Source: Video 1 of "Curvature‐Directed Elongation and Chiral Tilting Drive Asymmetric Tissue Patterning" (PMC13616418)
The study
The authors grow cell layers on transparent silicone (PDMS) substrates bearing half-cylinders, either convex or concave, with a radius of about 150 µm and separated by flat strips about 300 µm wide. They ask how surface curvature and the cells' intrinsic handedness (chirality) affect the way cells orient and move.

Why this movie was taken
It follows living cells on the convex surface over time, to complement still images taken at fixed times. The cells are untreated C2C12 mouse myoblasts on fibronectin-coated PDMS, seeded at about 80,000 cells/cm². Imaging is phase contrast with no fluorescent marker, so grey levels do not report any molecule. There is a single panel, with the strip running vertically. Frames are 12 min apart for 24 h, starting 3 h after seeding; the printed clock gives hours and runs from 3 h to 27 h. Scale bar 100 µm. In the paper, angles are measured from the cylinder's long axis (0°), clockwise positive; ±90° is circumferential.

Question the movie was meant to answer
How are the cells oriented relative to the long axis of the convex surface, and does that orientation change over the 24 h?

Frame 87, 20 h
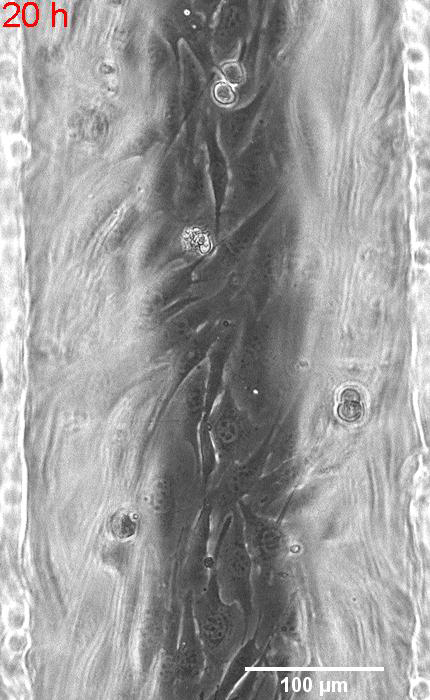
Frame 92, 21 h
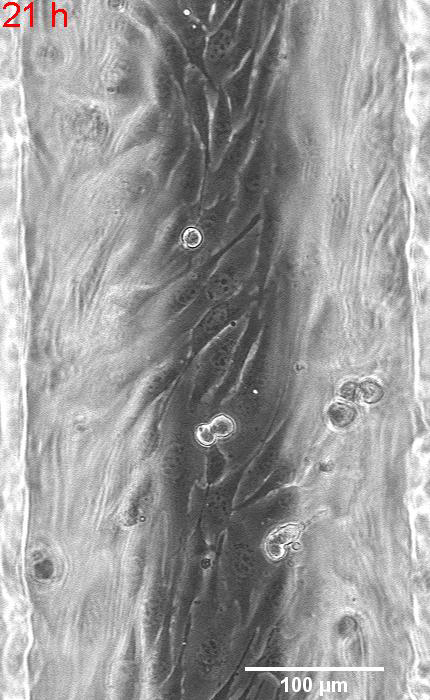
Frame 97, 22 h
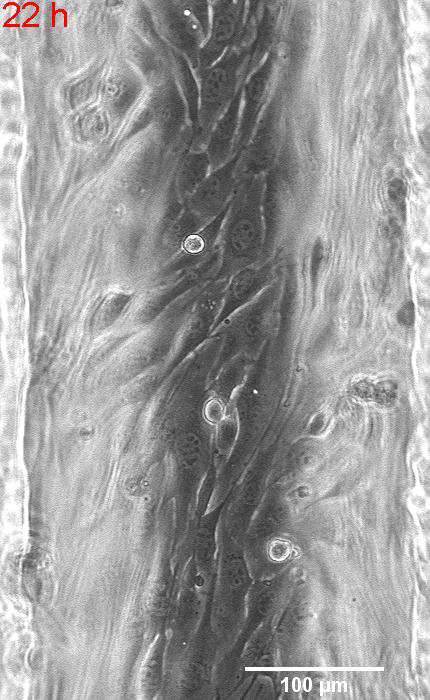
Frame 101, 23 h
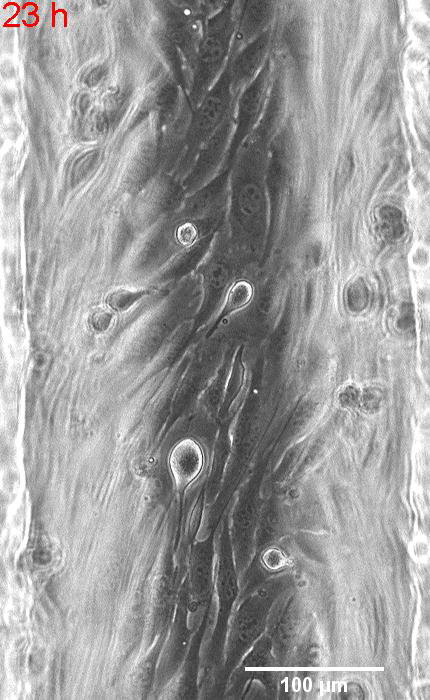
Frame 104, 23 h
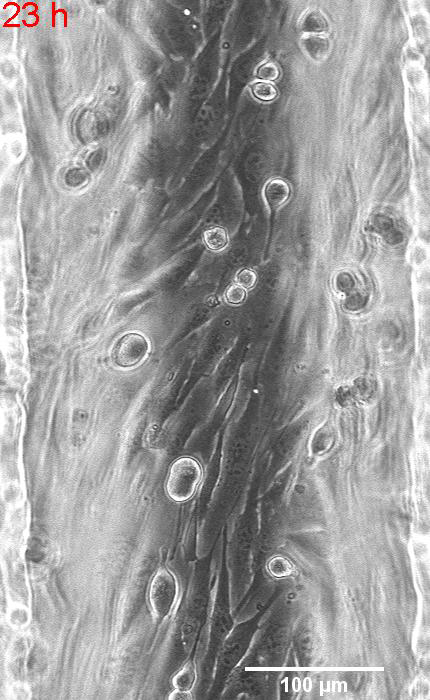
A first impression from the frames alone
A dead-cell remnant is carried across the crest along a clockwise oblique path, in bursts. Seen: the cell that turned granular at 20 h condenses into a sphere and hardly moves until about 23 h. It then travels across the crest and toward the upper end, by eye about 60-75 µm by 26 h, and stops at the far margin. Most of the travel falls in two bursts, between frames 101-104 and 110-115. A fixed spot on the substrate does not shift, and another round body on the lower margin stays nearly in place over the same hours, so stage drift does not explain it. The path leans clockwise but lies farther from the axis than the cells do. Inference: the remnant is a passive tracer of tugging or crawling by the cells beneath it, possibly an oblique handed transport that cell shape alone does not show. One remnant could also have been dragged by a single neighbour.

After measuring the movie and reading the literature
Dead cell moves across ridge beside neighbour
One dying cell on the ridge rounds up, stays put for about two hours, then shifts about 51 µm in two unlike jumps, the second while sitting on the edge of one moving neighbour; two dead cells on a flat strip were moved similar distances in opposite directions, so nothing here shows a special handed transport.

A myoblast on the crest of the convex strip dies at about 20 h. It blebs, scatters granules and is a bright sphere by frame 92. For ten frames it jitters but gains only 3.6 µm. It then crosses toward the opposite side, 51 µm net between frames 98 and 114. Fixed specks show that the stage did not carry it. The first reader saw a real event, with its length slightly overestimated. It is one body on one strip.

The route needs correcting. The first burst (101-104, 21 µm) goes across and slightly backwards, at 105° from the axis, and starts partly as recoil. The second (110-114, 31 µm) goes at 40°, nearer the 17-28° axis of the cells. The apparent 60-64° lean is only their sum. Around the first burst the body also changes size and smears, so a joined fragment or an identity change cannot be ruled out. At 115 it collapses and later positions are rough.

What moves it? The tests that would settle this, beads, more convex strips and altered chirality, cannot be run here. In the second burst the sphere sits on the bright edge of one elongated cell. In two consecutive steps the neighbour's nuclear patch moves much as the sphere does while six of six control patches move under 4 px, and masked flow on that side agrees in direction. Other measurements go against it: only two of five patch steps agree, flow on that side reverses in the next step, its total is far smaller than the sphere's motion, and the masked correlation is weak. The nucleus had also slid past the still sphere, so any attachment is loose. Carriage by one neighbour is likely for burst two, about 70%; the carrier in burst one is unknown. Adhesion and force are inferred.

Is it handed? Nothing measured supports that. Of two long-lived round bodies on this crest, one went clockwise and one to the other side. Two dead remnants on a flat strip moved about 37 and 59 µm close to the local cell axis, in opposite directions. So movement of remnants is not confined to the convex crest, but four bodies cannot settle any bias.

The parts of the source paper read do not mention remnants. They report living cells migrating toward positive angles on convex surfaces. C2C12 cells are known to engulf dead cells, so contact is expected. This is a genuine but ordinary event, most simply a dying cell loosely attached to moving neighbours.

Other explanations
Rivals 2 and 6 can hold together with the main explanation, so the figures do not sum to 100%.
1. Oblique handed transport beyond cell orientation: about 5%. For: net path 60-64° clockwise. Against: sum of two unlike bursts; 1 of 2 long-lived round bodies on this crest went clockwise and the other went 19 px at -81°; 2 of 2 flat-strip remnants went opposite ways (-72°, +131°).
2. Change of identity or joining of a fragment at 102-103, so part of burst 1 is not movement: about 15%. For: radius jump and smeared frame 102. Against: granular texture persists and no second sphere remains.
3. Rolling or medium currents: about 10%. For: ends at the crest margin, which is downhill; the flow match to the neighbour is incomplete. Against: it stays on a cell edge in burst 2, which is largely along the level axis.
4. Living, crawling rounded cell: about 5%. Against: blebbing and final collapse.
5. Stage drift: excluded.
6. Engulfment by the neighbour: cannot tell without a marker; C2C12 can engulf dead cells.

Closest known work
PMC10684882 (opened, passages), nearest outside paper: proliferating C2C12 engulf dead cells, and it cites living C2C12 engulfing apoptotic C2C12. Same: cell type and dead-cell contact. Differs: uptake assay, no movement tracked.
PMC13616418 (source, opened): living nuclei on convex surfaces migrate toward positive angles. Differs: not remnants.
PMC13522565 (not opened, abstract): force transmission by epithelial cells clearing apoptotic cells in zebrafish.
PMC10019763 (not opened, abstract): myoblast sheets as contractile active nematics.
Left as new: only a description of one remnant displaced on a convex myoblast layer, plus two on flat strips. Seven searches, of titles and abstracts only, found no such report.

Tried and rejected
A texture-centroid tracker was biased and lost the body; replaced by a hand-seeded circle fit. Unmasked flow correlated with the remnant (r = 0.41 and 0.69), but masking left r = 0.51 and about 0, so part was the remnant's own edge. The flow method recovered a synthetic shift exactly, which does not prove it on real cell motion. The round-body detector found this remnant (f85-114) but only 2 long tracks in the main movie, so it misses others; its first run gave no output. One detected track was scale-bar lettering and several were dividing or unclear cells, discarded by eye.

